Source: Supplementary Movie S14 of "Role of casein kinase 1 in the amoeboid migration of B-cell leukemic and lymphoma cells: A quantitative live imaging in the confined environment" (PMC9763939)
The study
The authors inject human B-cell leukemia and lymphoma cell lines under an agarose gel, which confines them against the bottom of the dish, film them live, and track their nuclei automatically to measure migration with and without inhibitors, chemokine or an integrin ligand.

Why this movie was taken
It is the unstimulated condition for MAVER-1, a mantle cell lymphoma line, to be compared with cells given the chemokine CCL19 on a VCAM1-coated surface. Here there is no chemokine and no VCAM1. Grey is transmitted light, showing the cell bodies; blue is Hoechst 33342, which stains nuclei. Single panel, widefield microscope, 10x objective, one frame every 10 s for 60 frames; the printed clock (minutes:seconds) runs from 00:00 to 09:50. Imaging in this assay starts about 30 min after injection. Scale bar 50 µm.

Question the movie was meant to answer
How do confined MAVER-1 cells behave over about 10 min without added stimulation, and how much, if at all, do they change shape or position?

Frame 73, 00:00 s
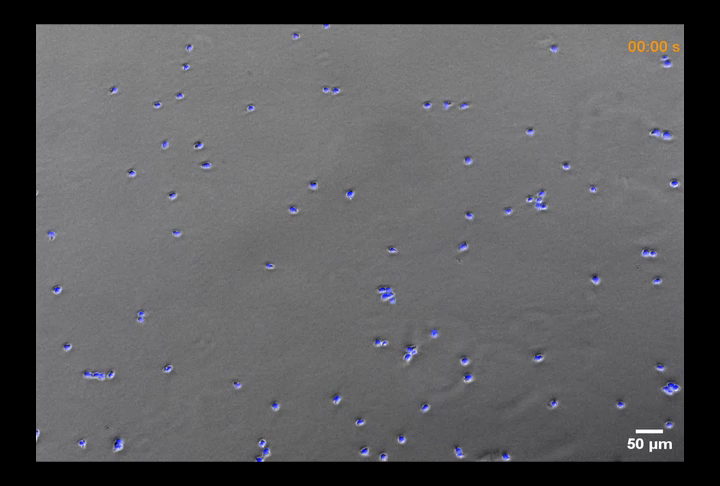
These are MAVER-1 cells, a human mantle cell lymphoma line, pressed between an agarose gel and the dish floor, a simple stand-in for the tight spaces B cells cross in lymphoid tissue. Lymphoid cells in confinement can move in an amoeboid way: actin polymerization or pressure-driven blebs push the front out, myosin II contracts the cortex and rear, and friction against the confining surfaces can give traction even with little integrin adhesion. In B cells generally, CCL19 acting through CCR7 polarizes this machinery, and VCAM1 engages the integrin VLA-4 for grip. Both are absent here, so the movie tests what the cells do on their own intrinsic activity.

At the start, the cells look largely unpolarized. Most are compact, round to slightly oval bodies roughly 15 µm across, with the Hoechst-stained nucleus filling much of each cell, as expected of lymphoid cells with scant cytoplasm. A few are slightly elongated or have a small extension at one edge, perhaps early polarity or a bleb, though 10x cannot resolve which. Many sit alone; others touch in pairs or groups of up to about five, from adhesion, recent division or simply how they settled. No shared orientation is evident, but one frame cannot show whether any cell is migrating.

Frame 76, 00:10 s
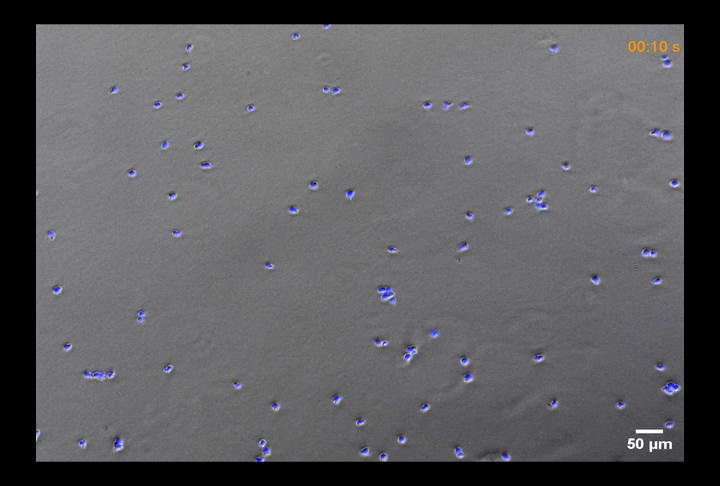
The cells hold their positions and shapes over these 10 s. Single cells, pairs and the small groups keep the same spacing, and each Hoechst-stained nucleus stays in place within its cell body. No cell extends a large new protrusion, and the touching cells neither separate nor pull closer together.

This is only weak evidence that the cells are non-motile. Lymphocytes crawling at around 10 µm/min, a typical speed in other settings, would advance less than 2 µm in this time, close to the limit of what can be followed here. Small blebs or cortical ruffling could also go unseen. The interval does argue against rapid passive sliding, because the population shows no common drift. The gel is therefore probably holding the cells steadily, so later displacement of individual cells against stable neighbours would point to their own actomyosin activity.

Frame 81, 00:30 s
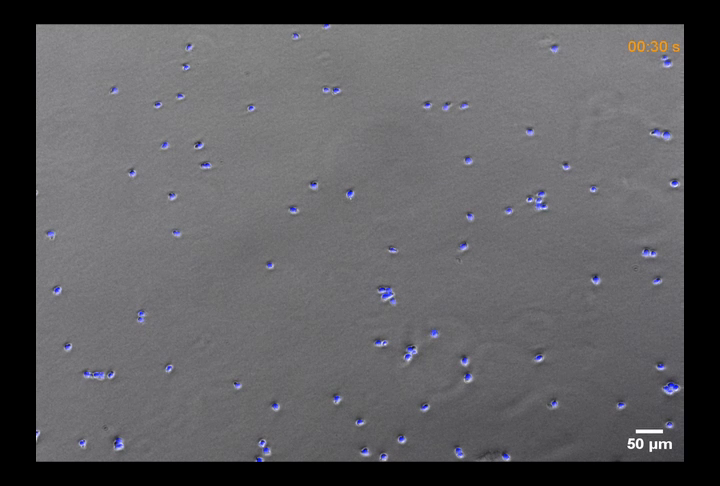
Most of the MAVER-1 cells stay where they are over these 20 s, but at least one is changing shape. An isolated cell left of the central cluster goes from oval to nearly round, mostly in the first 10 s, and stays round. Its Hoechst-stained nucleus also looks more compact, while its centre moves by no more than about 1–3 µm. Its neighbours keep their outlines, so a general focus change is unlikely to explain it.

The cell has probably pulled in a short extension as myosin II tightened the actin cortex, with the nucleus, which fills most of the cell, following the new outline. An oval cell turning under the gel could look similar. Either way, it is shape change without useful displacement: the cortex may be active, but no stable front and rear are evident. Elsewhere the pairs and clusters keep their contacts, and the small projection on a nearby single cell persists without carrying it forward.

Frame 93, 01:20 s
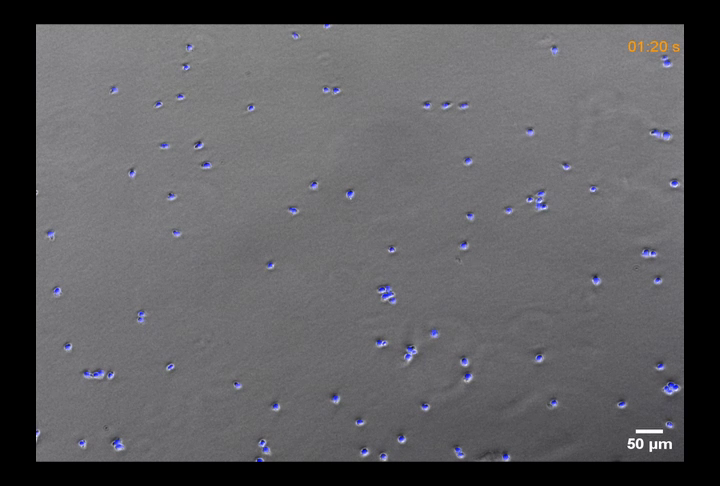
MAVER-1 cells keep remodelling their shape, and a few now creep as well. The isolated cell just above the central cluster shortens from a clear oval to a compact, nearly round body, mostly between 00:40 and 01:10, and then stays that way. Its Hoechst-stained nucleus shortens with it, while its centre shifts only about 2 µm. In the upper left, the single cell just left of a close but separate pair does the reverse, turning from a slanted outline into a long sideways oval, nearly in place.

Opposite changes in separate cells, beside neighbours that hold their outlines, argue against a common focus or gel effect. They probably reflect each cell's own balance of actin-driven extension and myosin II contraction, although an oval cell tilting or turning could look alike. A single cell to the right of the lower-left row does more: it moves steadily toward the upper right, about 3–4 µm in these 50 s and nearly 6 µm since the start, so a short-lived front and rear are likely there. Near the top right, another cell begins to stretch downward, carrying its nucleus about 3 µm. The larger groups keep their contacts, and the small pair below the central cluster draws a few micrometres closer.

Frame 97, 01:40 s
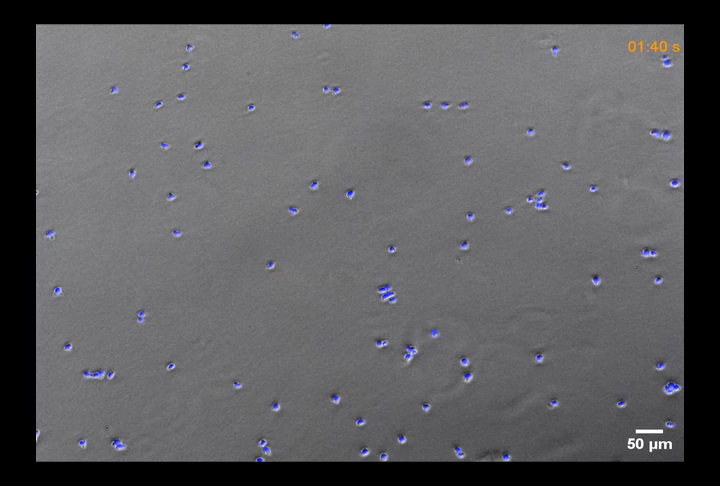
Most MAVER-1 cells keep making small, local shape changes almost in place, but one is still crawling slowly. In the upper left, the lower cell of a close but separate pair shortens from a broad oval to a more compact body, mainly after 01:30. Its upper partner stays oval. The middle cell of the row of three shifts about 2–3 µm toward its left neighbour while the outer two hold still. The single cell right of the lower-left row moves almost another 2 µm toward the upper right, for about 7.5 µm since 00:00. Outer cells and neighbours that stay put make common drift an unlikely cause of either shift.

Local cortical contraction probably explains the shortening, although tilting could look the same. The middle cell's shift could be a brief crawl or a change in shape that moves the nucleus. The steadier cell keeps one direction at about 4–5 µm/min, so some polarity can evidently last for more than a minute without CCL19. The cell above the central cluster stays round and the larger groups keep their contacts. The pair below that cluster keeps its closer spacing, its nuclei about 11 µm apart rather than nearly 15 µm at the start.

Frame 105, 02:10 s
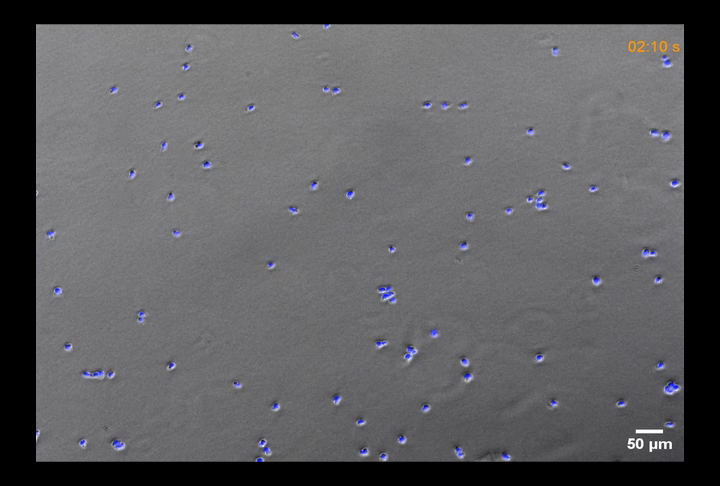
Most MAVER-1 cells still change shape far more than position, and their long axes are not stable. In the upper left, the single cell just left of the close pair swaps a sideways oval for an upright one, mostly between 01:50 and 02:00, and its Hoechst-stained nucleus turns or reshapes with it. Its centre moves by only a micrometre or two. It may have drawn in one side while extending another, or simply rotated under the gel; neither gives it a lasting front and rear.

The exception is the single cell right of the lower-left row, which by 02:10 lies almost 10 µm up and right of its starting place. About 4–5 µm/min in one direction for two minutes, with both ends of the cell advancing, is a short crawl, though still under a cell length. The touching pair near the lower-left edge becomes more compact, its two nuclei now hard to separate. Cortical contraction or one cell sliding partly over the other could do this; 10x cannot tell which. The middle cell of the row of three comes no closer to its left neighbour, so its small shift did not begin a sustained crawl. The central cluster keeps its contacts.

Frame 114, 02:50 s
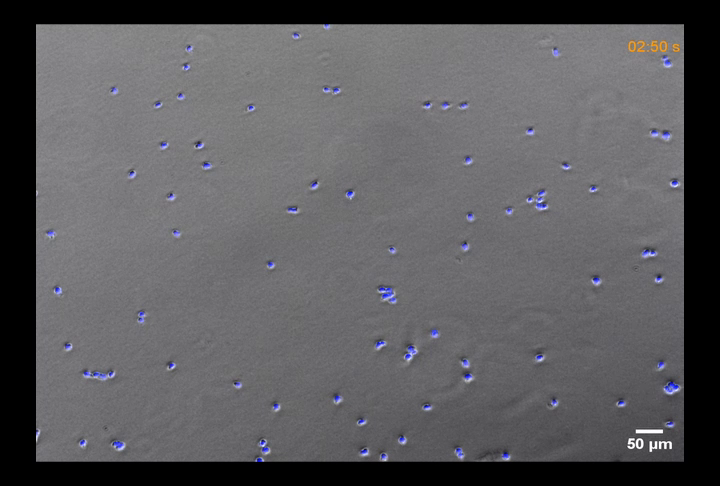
Individual MAVER-1 cells keep reshaping in opposite directions, and contacts within small groups can shift too. In the lower-left row, the middle cells extend or slide toward the right-hand cell by about 4–6 µm, closing most of the gap while both end cells stay put. A local crawl or a protrusion that carries the nucleus along could explain this, but it is still less than a cell length.

The cell upper left of the central cluster changes gradually from an irregular outline to a sideways oval, and its Hoechst-stained nucleus lengthens with it, nearly in place. A single cell below the cluster also becomes a flatter oval, mainly late in the interval. Meanwhile, the small pair below the cluster tilts and becomes more compact, so its cells probably pivot or contract while remaining in contact. In the upper left, the cell that had turned upright loses that axis, again suggesting short-lived polarity. Most other cells and the central cluster hold their positions.

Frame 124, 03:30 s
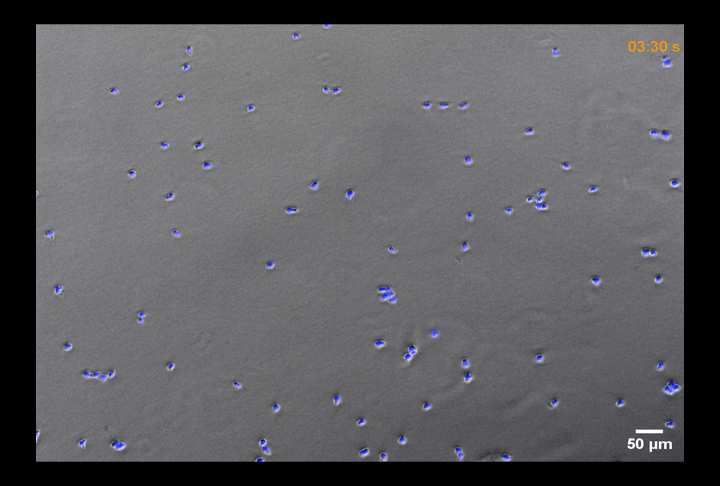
A few MAVER-1 cells now couple shape change to a small, directed shift, though none travels a full cell length. The sideways oval up and left of the central cluster moves gradually about 3 µm leftward. Its Hoechst-stained nucleus comes to sit toward that end, leaving a nucleus-poor region on the opposite side. Amoeboid lymphocytes often carry the nucleus forward with a narrow rear behind it, so this is probably brief polarity, although stretching in place could look similar. The middle cell of the row of three lengthens and shifts about 3–4 µm toward its left neighbour, mostly after 03:10, while both end cells hold still. It seems to move in bouts. Near the top right, the cell that had been creeping downward reaches about 7–8 µm below its starting place by 03:20, with both ends of the body carried along.

The cell above the cluster, rounded since about 01:00, lengthens again on a slant, so its contraction was reversible. The small pair below swings back to level, and a middle cell in the lower-left row bows out of line without detaching. The central cluster stays intact.

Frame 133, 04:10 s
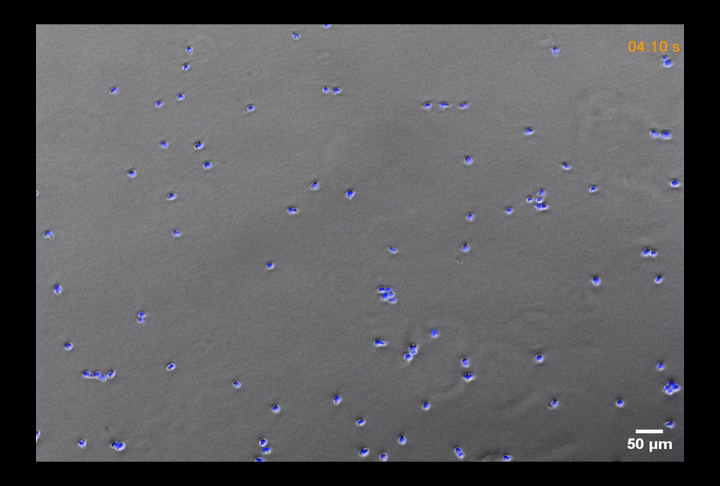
Brief polarity in the MAVER-1 cells is starting to reverse. The cell up and left of the central cluster, which had stretched with its Hoechst-stained nucleus at the left end, gradually shortens, and the nucleus moves back about 2 µm to the right. This undoes nearly half of its leftward shift, so that was probably a stretch or a failed step rather than the start of a crawl. Near the top right, the cell that had crept downward draws back about 3 µm. The middle cell of the row of three holds the position it gained.

Other cells become asymmetric as these relax. The small pair below the cluster, which had been compact, lengthens sideways again, with the narrower cell at its right end. Farther right, the lower cell of a vertical pair changes to a sideways outline over the interval. At the far left edge, a single cell shifts about 2 µm further left with a nucleus-poor knob on its trailing side. Without CCL19, cortical activity probably shifts direction before a front and rear can stabilise, although weak traction could also limit travel. Most cells and the central cluster stay put.

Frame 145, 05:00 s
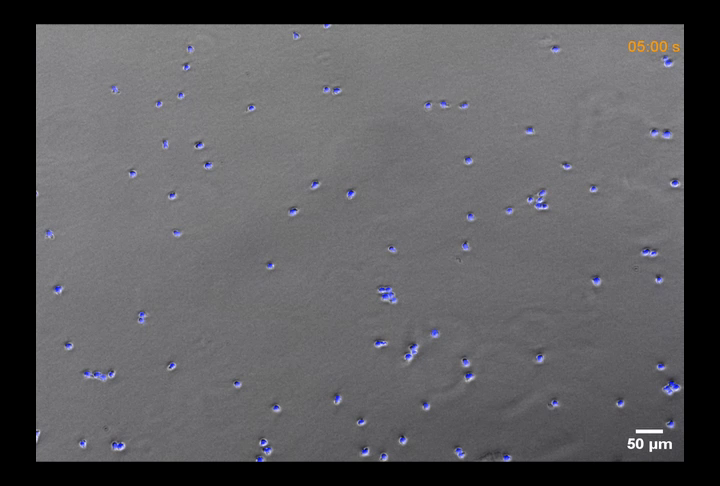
The MAVER-1 cells keep redirecting their shape without building on any one direction. In the upper left, the single cell beside the close but separate pair goes from a sideways oval to a narrow upright one, mostly from about 04:30 to 04:50, and its Hoechst-stained nucleus narrows with it. This cell stood upright once before and lost that axis, so it probably shifts cortical contraction repeatedly, although rotation under the gel could look the same. Farther toward the cluster, one cell takes on a slant while its lower-left neighbour becomes less flat, its nucleus sinking about 3 µm. Near the top right, the cell that had crept downward moves back another 3 µm, almost to its starting place, and flattens into a sideways oval, so its whole excursion was reversed.

At about 04:30 all the nuclei step some 0.7 µm rightward together while the transmitted-light background barely moves, an imaging offset rather than migration. The central cluster stays intact. The group of three to its lower right, however, stretches from about 34 to 39 µm long as its uppermost cell climbs outward without detaching, so these contacts yield while still holding.

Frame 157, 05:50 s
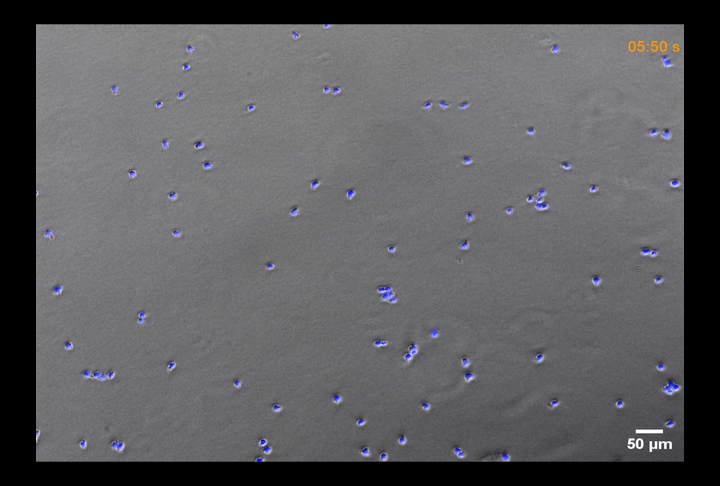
The MAVER-1 cells keep contracting and re-extending almost in place, and several recently formed axes are already lost. At the bottom centre, a single upright oval shortens to a nearly round body, mostly between 05:10 and 05:30, and stays that way. Its Hoechst-stained nucleus shortens with it. The cell up and left of the central cluster goes from a sideways oval to a more compact, slanted shape, and its nucleus ends about 3 µm farther right, so its earlier leftward stretch is now fully undone. The cell just above the cluster rounds up again. The newly flattened cell near the top right also regains a more compact outline.

The middle cell of the row of three takes another short step of about 2 µm toward its left neighbour by 05:20, then gives it back. Right of the cluster, an upright single cell widens sideways and shifts only about 2 µm. These mixed directions fit cell-by-cell changes in cortical tension and protrusion, though rotation under the gel remains possible. Repeated rounding suggests that extensions are usually withdrawn before they can become a stable front. The central cluster keeps its contacts, and no cell makes a clear, sustained advance.

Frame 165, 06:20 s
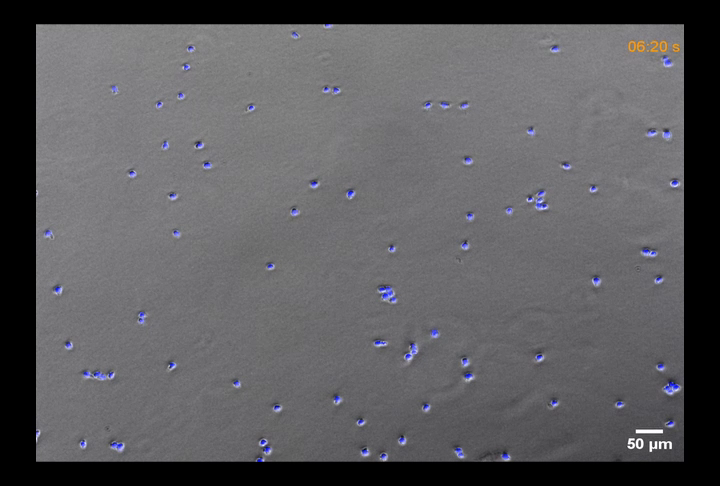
The MAVER-1 cells keep switching their axes within tens of seconds, again with little travel. Between the upper-left cells and the central cluster, one slanted cell becomes a flatter, sideways oval, mostly between 06:00 and 06:10. Its lower-left neighbour loses its slant and becomes more compact over the same period. In both, the Hoechst-stained nucleus takes on the new outline, while the centre moves only about 1 µm. Nearby cells hold their outlines, so local changes in cortical tension are more likely than a focus or gel effect, though tilting or rotation could look similar.

The narrow upright cell in the upper left becomes more compact, a second loss of that axis. The middle cell of the row of three backs away from its left neighbour by about 2 µm while its end cells stay put, so it can reverse as well as advance. Near the right edge, the left cell of a close pair lengthens and shifts perhaps 3 µm away from its partner, too little to call a crawl. The central cluster keeps its contacts, so cortical activity still does not become sustained migration.

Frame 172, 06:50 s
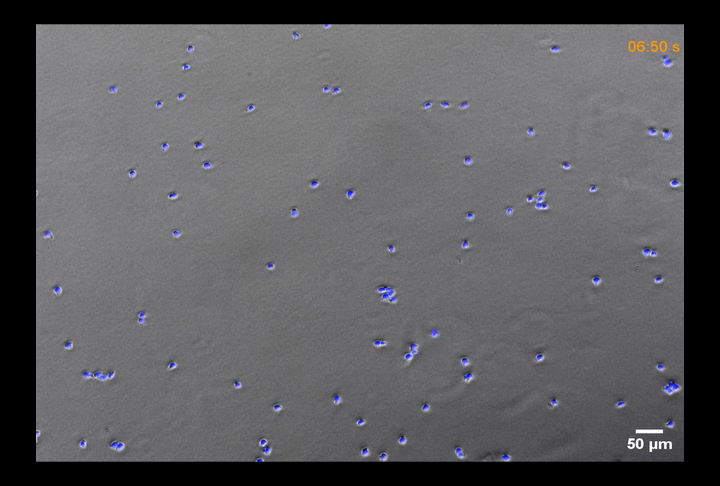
The MAVER-1 cells keep replacing one axis with another, still almost in place. The compact lower-left neighbour of the pair of single cells between the upper-left group and the central cluster stretches into an upright oval, mostly between 06:30 and 06:40, and its Hoechst-stained nucleus lengthens with it. Its partner keeps its sideways outline. The cell above the cluster also seems to lengthen again on a slant, so its rounding was once more temporary.

Right of the cluster, the lower cell of the vertical pair becomes less elongated, though it keeps a slant. The middle cell of the row of three continues to back away from its left neighbour, by another micrometre or so. Near the right edge, the recently lengthened cell of the close pair shortens, so that extension did not become a crawl. Shifting cortical contraction probably drives these reversals, though rotation under the gel could look similar. A single cell lower left of the cluster shifts about 3 µm right and downward, a possible small step. The central cluster keeps its contacts.

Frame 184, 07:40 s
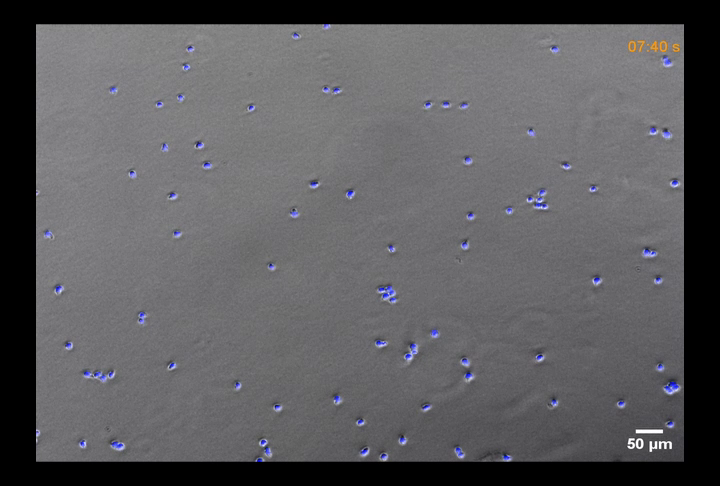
The MAVER-1 cells become briefly asymmetric, and in one of them asymmetry accompanies a slow creep. The single cell up and left of the central cluster that had stretched upright broadens at its lower end from about 07:10. Its Hoechst-stained nucleus spreads sideways there, leaving a nucleus-poor knob above. Within this interval its centre shifts by only a micrometre or two, but since 03:30 its nucleus has moved about 10 µm down and to the right, and its body about 8 µm. The knob could therefore be a narrowed rear left behind by this creep, or a bleb. Tilting could also shift the nucleus within the outline.

The upper-left cell beside the close but separate pair turns narrow and upright again by about 07:10, a third time, then broadens at its base. It seems to return to similar axes rather than hold one, perhaps because local anchoring or confinement favours them. The isolated cell left of the cluster goes from a sideways oval to a compact body, mainly between 07:10 and 07:20, probably through cortical contraction. The small pair below the cluster also becomes more compact, while the cluster keeps its contacts.

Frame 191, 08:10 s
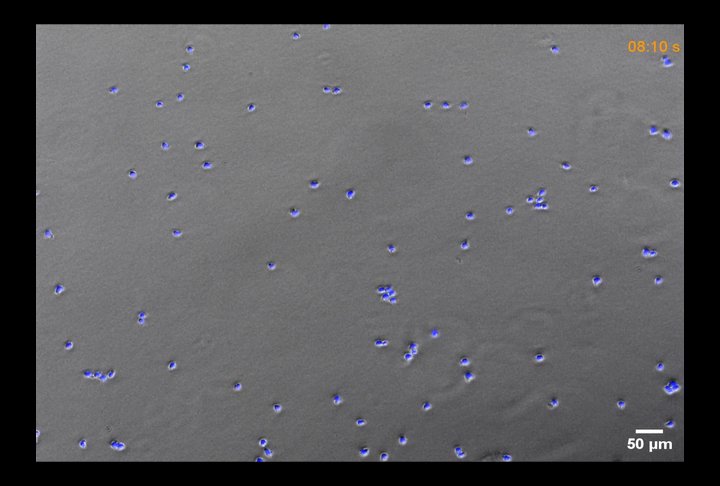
The MAVER-1 cells withdraw several of their recent asymmetries, again without moving off. The upper-left cell beside the close but separate pair loses its upright, broad-based shape within about 20 s, and its Hoechst-stained nucleus draws up into a compact form. The centre shifts only about 2–3 µm. This third loss of the axis fits repeated extension and cortical contraction, though rotation could look similar. The knobbed cell up and left of the central cluster keeps its nucleus low while the knob appears to shrink, which favours a bleb or short extension being pulled back over the rear of a crawling cell.

At the bottom centre, right of the cell that rounded earlier, a slanted oval also becomes compact by about 08:00. The small pair below the cluster does the opposite: its two nuclei become easier to separate as the pair lengthens sideways, so its compaction was reversible and its contact probably flexible. The central cluster stays intact, and the isolated cell to its left remains compact.

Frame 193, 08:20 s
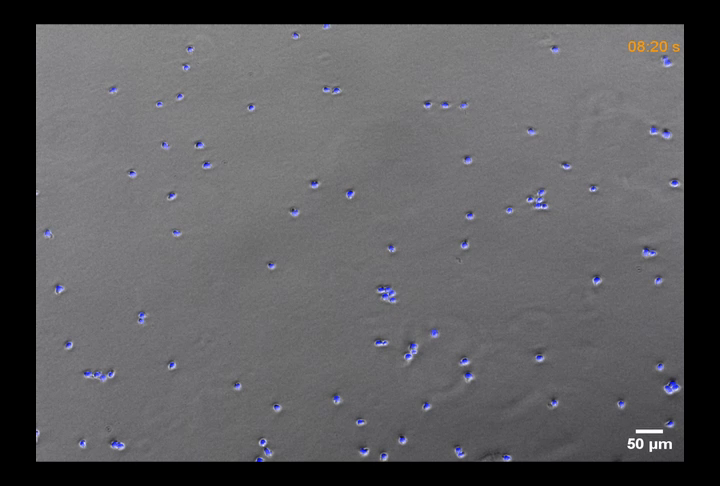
The MAVER-1 cells hold nearly the same shapes and positions over these 10 s, with no large new protrusion. The typical nucleus moves only about a third of a micrometre, no less than in other 10 s steps of the movie, so this short interval is not a pause; it shows how slowly most of the reshaping proceeds. The isolated cell left of the central cluster begins to lengthen sideways again, its Hoechst-stained nucleus flattening with it, and the middle cell of the row of three shifts about 1 µm toward its left neighbour. The small pair below the cluster stays lengthened sideways with two separable nuclei, so its recent loosening was not just a one-frame flicker. The cluster and the group to its lower right keep their contacts.

Actin turnover and myosin II tension probably continue throughout, roughly balanced in most cells, and small cortical movements could go unseen at 10x. No shape change so far has carried a cell as far as its own length.

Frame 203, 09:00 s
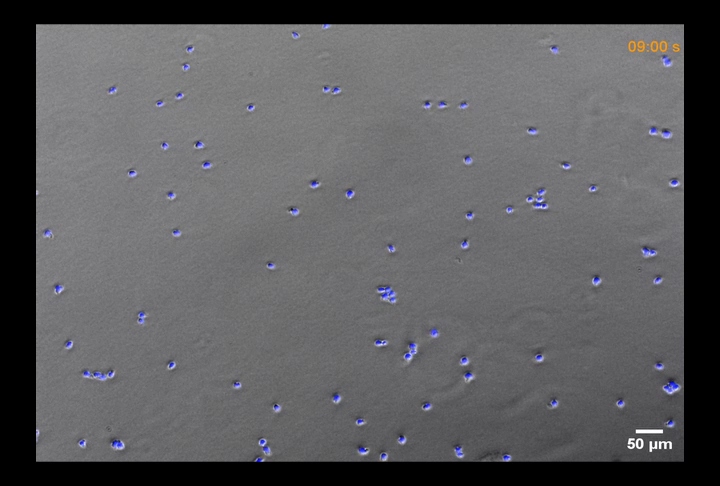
The MAVER-1 cells continue small bouts of shape change, and one steps again. The middle cell of the row of three shifts about 5 µm toward its left neighbour, mostly in the last 20 s, while both end cells hold still. It has moved this way before and later given ground, so this is probably another brief step, with its nucleus carried along. The isolated cell left of the central cluster lengthens further into a sideways oval by about 08:30 without moving off.

The knobbed cell up and left of the central cluster rounds its Hoechst-stained nucleus to one side by about 08:40, and its nucleus-poor knob then extends leftward. The knob was therefore not simply being withdrawn, as I suggested at 08:10. It may be a bleb or extension that re-forms in a new direction. The nucleus meanwhile moves back upward by about 2 µm.

A single cell toward the upper right flattens sideways, and the lower-left touching pair compacts again. Shared drift is under 1 µm, too small to count as movement. The central cluster keeps its contacts.

